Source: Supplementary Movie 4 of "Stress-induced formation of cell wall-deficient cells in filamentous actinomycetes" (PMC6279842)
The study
The authors grow the filamentous soil bacterium Kitasatospora viridifaciens in medium with high sucrose and study round, wall-deficient cells found in these cultures, which they call S-cells.

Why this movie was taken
It follows an S-cell after it is moved to a fresh medium. The strain is a ΔssgB mutant; ssgB is required for sporulation, so spores in the sample can be excluded. S-cells were collected by filtration from a 7-day liquid culture, placed in an imaging dish and covered with a patch of solid R5 medium at 30 °C. Single panel, greyscale transmitted light, no fluorescent marker; 40x water immersion objective, projections of the in-focus planes of z-stacks (1 µm spacing). The clock printed in the frames runs from 0 to 930 min over 32 frames, so about 30 min per frame if evenly spaced. Scale bar 20 µm. The frames carry no labels identifying individual objects.

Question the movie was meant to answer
What happens to an isolated ΔssgB S-cell over time on solid R5 medium?

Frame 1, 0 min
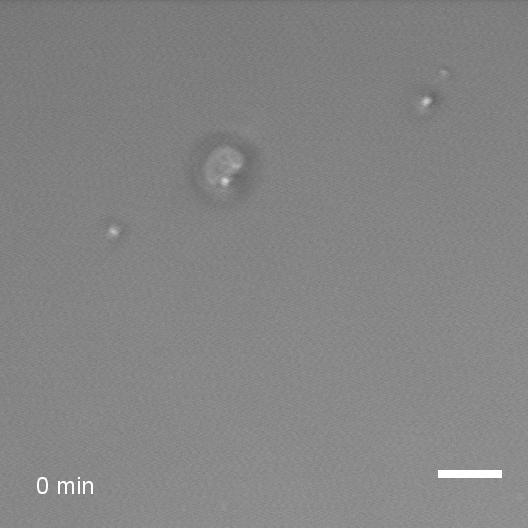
Kitasatospora viridifaciens normally lives as branching hyphae: a DivIVA-based complex at each tip directs peptidoglycan synthesis there, so the filament lengthens only at its ends while the wall holds turgor. An S-cell has lost that architecture. With little or no functional wall, its membrane has nothing to impose a cylinder, so the cell rounds up and depends on an osmotically supportive medium. R5, the sucrose-containing medium classically used to regenerate streptomycete protoplasts, gives that support. The experiment asks whether such a cell is a dead end that lyses, keeps multiplying without a wall, or rebuilds a wall and re-establishes a growing tip. SsgB helps position FtsZ for sporulation septa, so deleting it rules out a spore as the source of any new filament.

At the start, one cell sits isolated, with no hypha attached. It is roughly 12 by 16 µm, far wider than a typical hypha of about 1 µm, and rounded but indented on one side, as expected for a body without a rigid wall. Its contents look uneven, with a compact refractile spot at the indentation, perhaps dense cytoplasm, a vesicle or an adhering particle. The few smaller refractile bodies nearby could be small S-cells or debris. Nothing yet shows whether any of them is viable.

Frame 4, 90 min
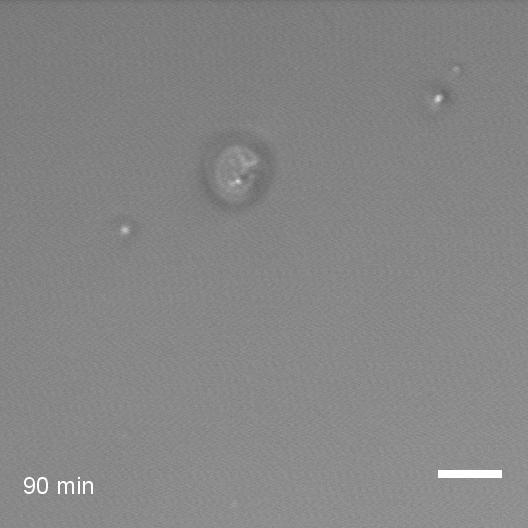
The S-cell tolerates the transfer: after 90 min it is intact and still strongly refractile, so its membrane has kept its contents in on R5. It has filled out modestly, to about 14 by 18 µm, and its lower lobe, faint at the start, is now clearly part of the body. Much of this appears within the first 30 min, which fits water entry as the cell equilibrates with the new medium. Membrane and cytoplasmic growth could add to it, and a small focus change may exaggerate it.

The indentation persists, and the contents beside it now look more divided, with refractile material on both sides. This could be folded membrane, internal vesicles or dense cytoplasm; transmitted light cannot tell them apart. No hypha or bud has emerged. If the cell is going to regrow, it is probably still in a lag, rebuilding wall synthesis before a polar tip can form. The small neighbouring bodies show no growth.

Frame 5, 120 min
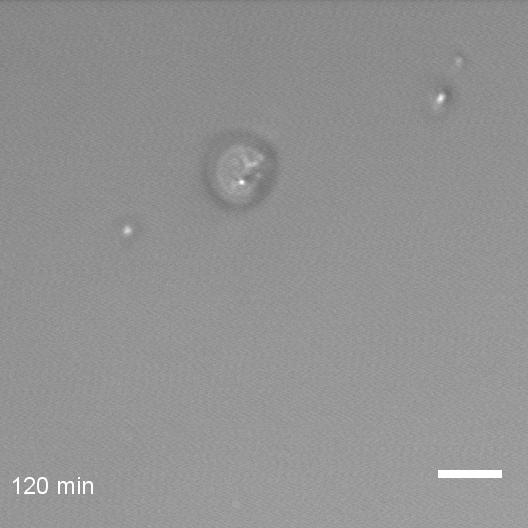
The S-cell stays intact and still shows no sign of polar growth two hours after transfer, but it has not stopped enlarging. It remains about 18 µm long while its projected area gains nearly a tenth in half an hour, much as in the half hour before, mainly by widening. Water entry through an unwalled membrane should usually balance within minutes, so a steady gain over two hours suggests that membrane and cytoplasm are also being added. A slightly sharper focus may add a little to the latest step.

Its contents are still uneven. The branched refractile material above the indentation persists, and a small body is now clearer within the indentation. This could be membrane or cytoplasm filling the gap, or a vesicle coming into focus. The compact spot below looks sharper, but so does a neighbouring particle, so this need not mean that material is condensing.

No hypha or bud has emerged, which fits a continuing lag but does not prove that wall synthesis has restarted. The faintest neighbouring body has shifted about 2.5 µm relative to the others without growing, so it is probably only loosely held.

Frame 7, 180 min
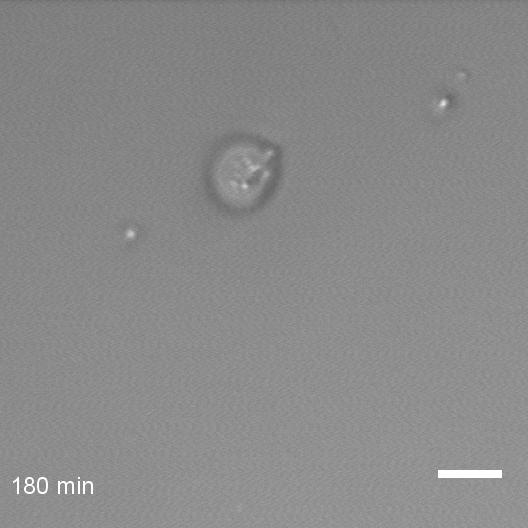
The S-cell is breaking its rounded symmetry: a narrow point now pushes outward from the shoulder above the indentation. The refractile material there was blunt at 120 min, reached the margin by 150 min, and now bends the outline into a corner. Allowing for drift, its end has advanced roughly 3 µm in an hour. An outgrowth confined to one site suggests localised wall synthesis, possibly a new DivIVA-marked tip. A wall-less membrane bulge could look the same, so steady extension as a narrow cylinder is the test.

The body keeps enlarging, to about 17 by 20 µm, and its projected area rises by about a quarter in the hour. The gain is at least as fast as before, which favours growth of membrane and contents over a passive osmotic adjustment that should be fading by now. The small body in the indentation has lengthened into a strip along the margin, nearly enclosing the darker gap. This favours membrane or cytoplasm closing the gap over an isolated vesicle, though focus may contribute. The neighbouring bodies show no growth.

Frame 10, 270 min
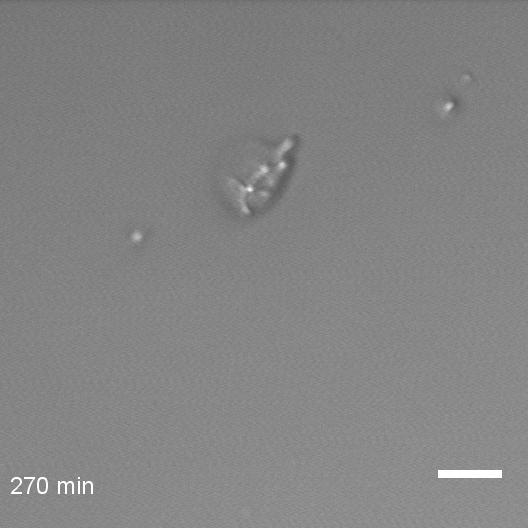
The S-cell is committing to polar outgrowth: the corner has become a short, blunt process that lengthens along a steady axis. Allowing for drift, its tip advances about 5–6 µm in 90 min while the process stays roughly 2 µm wide. That favours wall-supported tip growth, perhaps DivIVA-directed, over a membrane bulge. The smallest particles look nearly as wide, so blur accounts for much of this width and the process may be no thicker than a normal hypha.

Meanwhile the rounded body pales abruptly between 180 and 210 min, leaving a faint outline of nearly its former extent. Cytoplasm may be leaking out or diluting, or the body may have flattened; a focus shift is unlikely to explain it alone, because the neighbouring bodies barely change. The refractile material persists, and from the compact spot a branch reaches the lower margin by about 240 min. The membrane-folding and gap-closing readings now look less likely: this network is probably walled or wall-forming material assembling in or on the cell, with the process as its outward extension. The neighbouring bodies remain inert.

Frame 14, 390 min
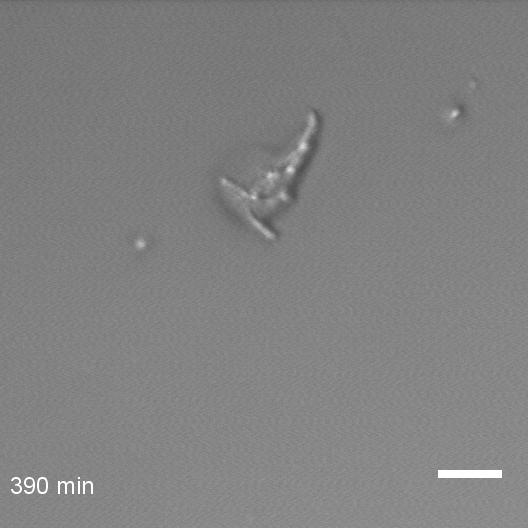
The S-cell is now growing from several sites at once, which strongly favours a rebuilt wall and re-established polarity over passive membrane bulging. Allowing for drift, the original upper tip advances about 11 µm in two hours, faster than before, and bends near its end while keeping a narrow, elongated form. The branch from the compact spot crosses the lower margin and becomes a second process, its tip advancing about 9 µm. An opposing arm lengthens more slowly, by roughly 4 µm, toward the other side of the body.

Each extending end probably carries its own DivIVA-marked growth zone; several tips arising from one large cell could reflect polarity re-forming independently at multiple sites. Between 360 and 390 min, a small corner also appears on the margin between the two main processes, possibly another tip.

The pale rounded body remains partly outlined, so it has neither vanished nor visibly become a hypha as a whole. The persistent refractile network connects the outgrowths, supporting its reading as wall-forming material. The neighbouring bodies still do not grow.

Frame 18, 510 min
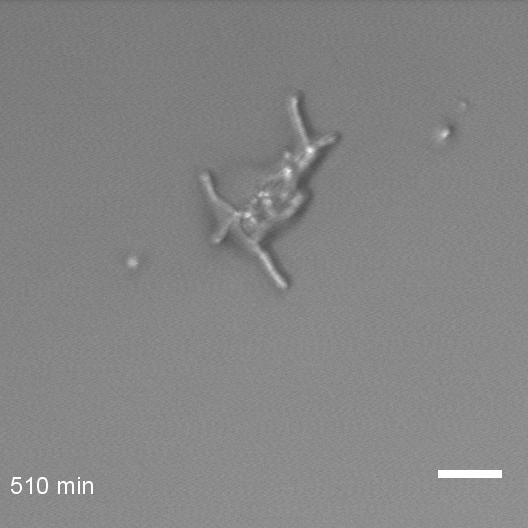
The S-cell is now building a small branched mycelium, strengthening the case that it has regained wall-supported polar growth. Allowing for drift, the upper and lower tips each advance about 11–12 µm in two hours, close to the upper tip's previous pace, so added growth comes largely from more active tips rather than faster ones. The opposing arm speeds up to roughly 8 µm, and the marginal corner lengthens by about 10 µm, confirming it as another outgrowth.

Two new branches also appear: one near the base of the opposing arm from about 420 min, the other on the outside of the upper process's bend by 450 min. Both reach about 9 µm. In Streptomyces, DivIVA foci left behind a growing tip seed branches, often on the convex side of curved hyphae; the same probably happens here.

A small bump on the upper flank may be another incipient tip. The pale rounded body remains only a faint partial outline while the network around it grows, and the neighbouring bodies stay inert.

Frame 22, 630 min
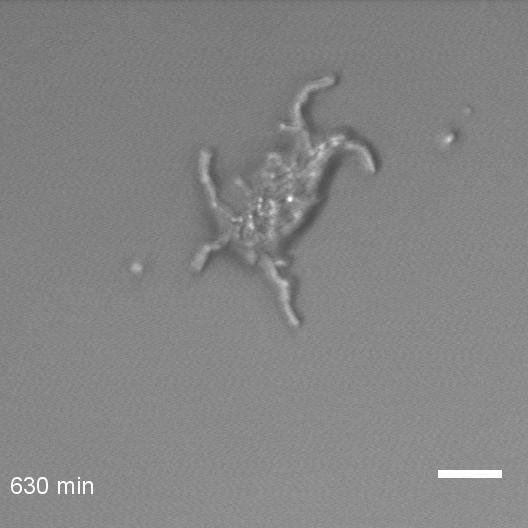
The former S-cell is now expanding as a mycelium, adding length at existing tips and starting more of them. Allowing for drift, the upper tip and the branch from its bend each grow roughly 14–15 µm along curving paths, slightly faster than before. The lower tip, the opposing arm and its basal branch advance about 9–11 µm. The processes remain narrow while they curve, which fits wall synthesis confined to the ends.

The process from the marginal corner grows along the cell's flank and reaches the upper process by about 570 min, forming a continuous edge. It could be touching, overlapping or fused.

A bump on the convex side of the upper process at 570 min becomes a spur of about 5 µm, consistent with the proposed DivIVA-seeded branching. Shorter projections also appear beside the lower process and on the upper-left flank from about 600 min. Meanwhile the core becomes wider and more densely textured, probably through crowded internal branching, and hides the old rounded body. The neighbouring bodies stay inert.

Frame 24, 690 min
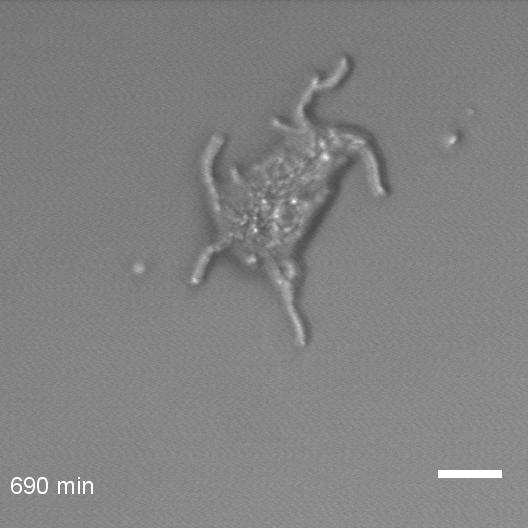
The mycelium keeps expanding by growth at its ends. Allowing for drift, the two upper tips, the lower tip and the opposing arm each advance about 6–7 µm in an hour, while the basal branch adds roughly 4–5 µm. The upper tips hold their earlier pace, whereas the lower tip and opposing arm speed up slightly, perhaps because more cytoplasm and precursors now reach them.

Younger outgrowths behave like true tips too: the spur on the topmost process lengthens to about 9 µm, and the upper-left projection extends by about 4 µm. A sharp point appears on the outer side of the topmost process's bend, possibly another incipient branch. Beside the lower process, the short projection becomes a rounded loop, probably by curling back or overlapping it.

The core fills in with finer texture and broadens toward the upper tips, which fits internal branching, although overlapping planes may exaggerate its density. The neighbouring bodies remain inert.

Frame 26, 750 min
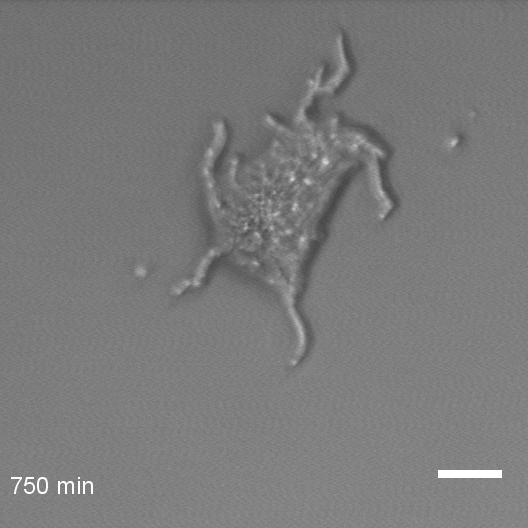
The mycelium keeps extending while its tips change course. Allowing for drift, both upper tips grow about 8–9 µm, slightly faster than in the previous hour, the lower tip and basal branch about 7 µm, and the opposing arm about 6 µm. Three ends bend sharply: the topmost tip swings back, the other upper tip hooks, and the basal branch kinks from 720 min. The older segments largely keep their shape, as expected when a rigid wall records the path of tip-confined growth. The polarity complex may be shifting off-axis, a new tip may have taken over beside an old one, or the medium may be deflecting it.

The point on the topmost process lengthens to about 6–7 µm, confirming it as a branch, and a small bump stands on the opposite side of the same stretch. On the other upper process, two more emerge: a short spur near its base and a projection at its outer bend, again fitting branching on convex sides.

The core spreads into the base of the lower process, absorbing or obscuring the loop there, probably through crowded hyphal growth. The neighbouring bodies remain inert.

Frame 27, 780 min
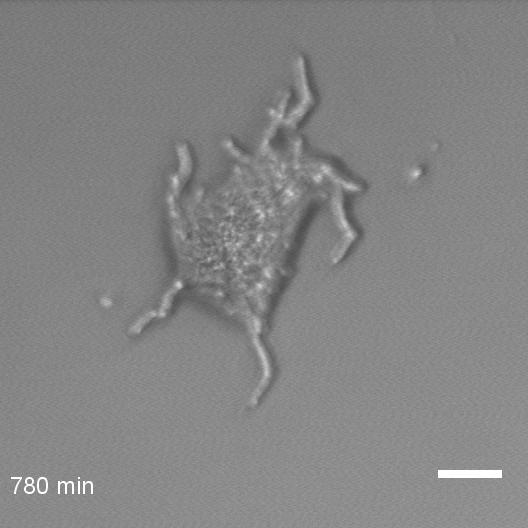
The mycelium keeps growing at its ends, and the newer branches now contribute about as much length as the older tips. Allowing for a drift shared with the neighbouring bodies, the hooked upper tip advances about 5–6 µm in 30 min and runs nearly straight beyond its kink, which stays in place. That points to a lasting reorientation of the growth zone, with the older wall recording the turn. The projection at that process's outer bend lengthens by about 4 µm and the spur near its base by about 4 µm, confirming both as branches. The topmost tip, lower tip, opposing arm and basal branch add about 3–4 µm each, so the hooked tip is the fastest rather than any one tip lagging. The bump opposite the topmost process's branch has become a short outgrowth, so two branches now leave that stretch in different directions.

The core barely widens but becomes more finely granular, and it partly obscures the short projection beside the flank, consistent with continued internal branching. The neighbouring bodies remain inert.

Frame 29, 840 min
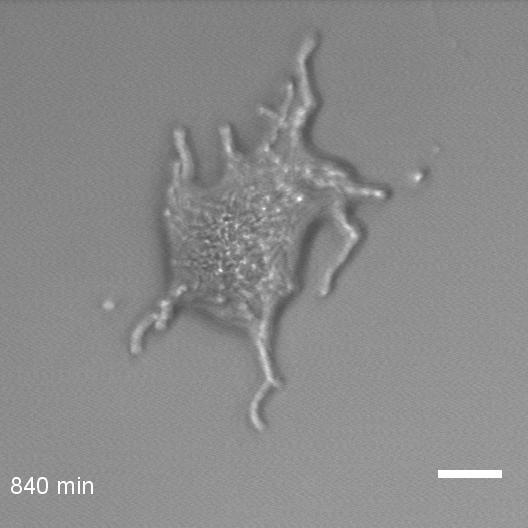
The mycelium is growing at its edges and filling in behind them. Allowing for drift, the hooked upper tip adds about 10 µm in the hour, holding its pace, and the topmost tip about 8–9 µm. The outer-bend projection and lower tip add about 7 µm, and the opposing arm and basal branch about 5–6 µm. The oldest spur of the topmost process swings outward and adds about 5–6 µm, and the young outgrowth opposite that process's branch reaches about 7 µm, so side branches behave as full tips.

Small points now stand on the outer side of the lower process's sharp bend and at the basal branch's kink, probably new branches. The spur from the base of the hooked process meets or overlaps the topmost process by 810 min, closing the gap between them; fusion cannot be judged.

The core spreads into the recess beside the flank, and fine streaks at its edges look increasingly fibrous. That supports crowded hyphae over granular cytoplasm, although individual filaments are not resolved. The neighbouring bodies remain inert.

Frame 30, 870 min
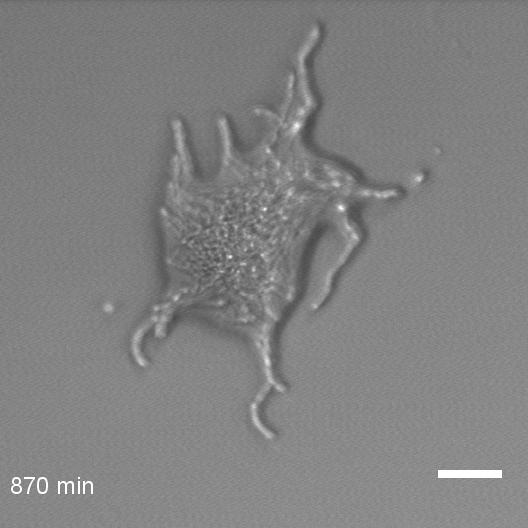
The mycelium keeps lengthening at its ends while new branches become active tips. Allowing for drift, the hooked upper tip adds about 5 µm in 30 min, holding its pace, and the outer-bend projection adds about 4 µm, close to its earlier pace. The basal branch grows about 4 µm and curves back toward the core; the other long tips, including the opposing arm, add about 3–4 µm. The neighbouring bodies remain inert.

The points at the lower process's sharp bend and the basal branch's kink each lengthen by about 2 µm along their own axes, confirming them as branches. Both sit where an older tip turned, again fitting polarity complexes left behind at bends, though DivIVA is not seen here.

The core fills in around the base of the basal branch. Streaks now fan toward the outgrowths, as expected if crowded hyphae run out from the centre. This sustained growth occurs without SsgB, so its sporulation role is not needed to regain polar growth.

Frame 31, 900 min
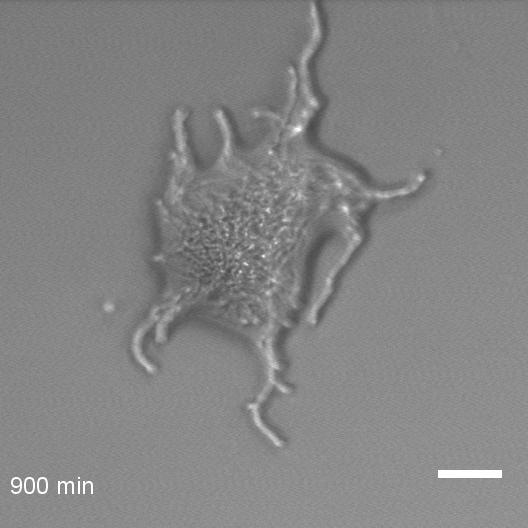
The mycelium extends its established tips and starts new ones along edges that had been smooth. The topmost process, which reaches farthest from the core, adds about 8 µm or more in 30 min, roughly twice its recent pace, and arrives at the edge of the field, so its end can no longer be followed with confidence. The long process running back along the core's side adds about 4–5 µm, and the lower tip about 4 µm. The bends behind these tips hold their positions to within about 1 µm, again as expected if the older wall is rigid and growth is confined to the end.

A pointed projection of about 3–4 µm now stands on the previously even flank, probably a hypha from the crowded interior reaching the margin. A stub also emerges on the lower process between its base and its first branch, and a small bump at that process's second bend could be an incipient branch.

One side process bends and closes the gap to a neighbouring body. The two cannot be separated, so part of its apparent gain may be that body; chance contact is likelier than attraction. The core's streaks look more radial, while the other neighbouring bodies remain inert.

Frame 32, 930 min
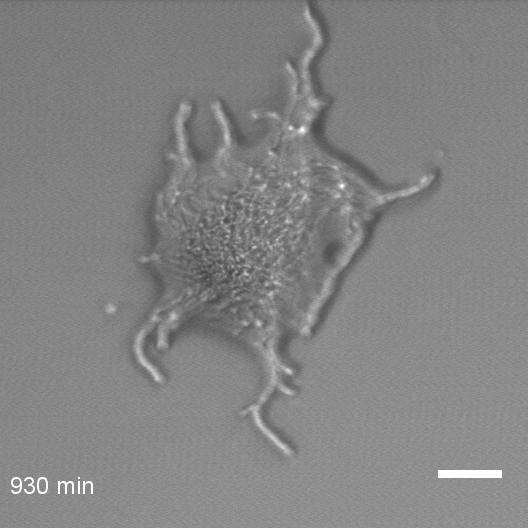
The former S-cell ends the movie as a branching mycelium that is still growing. Allowing for drift, most visible tips add about 3–4 µm in 30 min. The projection on the flank adds about 5 µm, and the bump at the lower process's second bend lengthens to a spur of about 3–4 µm, confirming both as branches. The stub above the lower process's first branch lengthens into a second one that runs nearly parallel to it. A new point stands on the outer side of the topmost process's sharp bend, possibly another incipient branch at a place where an older tip turned.

The largest change is that the gap beside the long side process fills almost completely, leaving one dark hole. The fill is faint and nearly smooth, and tips advancing 3–4 µm could hardly close it alone. A liquid film or the overlying medium settling between hyphae is therefore plausible, alongside thin, unresolved hyphae. The same may have contributed to some earlier infilling of the core's edges, although the streaked centre still fits crowded hyphae.

The movie thus shows this S-cell giving rise to polar, branching growth without SsgB, while the neighbouring bodies still at hand never grow.

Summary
An S-cell lacks the wall that makes a hypha cylindrical, so it must rebuild localised wall synthesis to regain filamentous form. DivIVA organises polar growth in actinomycetes, and wall-less L-forms of this same species cannot return to walled growth without it [PMC12585849]. Here one isolated cell, roughly 12 by 16 µm, stayed rounded for about two hours on R5 but kept enlarging, its projected area rising by about 70% by 180 min. Between 150 and 180 min its margin was pushed into a corner, which became a short process by 270 min. Between 180 and 210 min the rounded body paled, leaving an outline of similar extent, while refractile material inside it persisted as a branched network. By 390 min several sites were extending, and from 420 min side branches appeared. Tips then typically advanced about 5–10 µm per hour, while older bends kept their shape, as expected if walled hyphae grow only at their ends. By 930 min a branching mycelium with a streaked, granular centre had formed, and one hypha had reached the edge of the field. The neighbouring bodies never grew.

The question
This isolated ΔssgB S-cell survives transfer, lags while enlarging, then gives rise to a branching mycelium. The movie answers the question clearly for this cell's fate: it is rounded with no hypha attached at 0 min, bears a process at 270 min, has several long, branched processes at 630 min, and is a mycelium at 840–930 min. Because the mutant cannot sporulate, a spore is excluded as the source. The mechanism is answered only partly. Wall and polarity proteins are not labelled, so wall regeneration is inferred from shape, and a walled fragment inside or adhering to the cell, such as the compact spot at 0 min, is not fully excluded. One cell also cannot show how often S-cells switch.

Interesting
First, the rounded body pales at 180–210 min as the inner network persists and starts extending. Perhaps only part of the cell converts, while the rest leaks or dilutes. Focus alone is unlikely, because neighbouring bodies keep their contrast, but flattening could contribute, so confidence in leakage is low. Cytoplasmic GFP, a membrane dye and a fluorescent D-amino acid marking new peptidoglycan would show which compartment survives and where wall forms.

Second, several branches arise where older tips turned, notably on the upper processes (450–750 min), the basal branch (840–870 min) and the lower process (840–930 min). Polarity complexes may be left behind at bends; in Streptomyces, new DivIVA foci split from tip foci, and branches have been reported to prefer the outer side of curved hyphae [PMC3297577]. Confidence is moderate for the pattern and low for the cause. DivIVA-fluorescent protein imaging, with branch positions scored against curvature, would test it.

Third, the cell enlarges steadily for three hours before and during the first outgrowth, and outgrowths then begin at several sites within hours. Growth of membrane and contents may precede polarity, and a large cell may support several polarity sites. Confidence is moderate for enlargement and multiplicity, low for the cause. Counting tips against initial S-cell size, and measuring cell volume with a membrane dye, would test it.

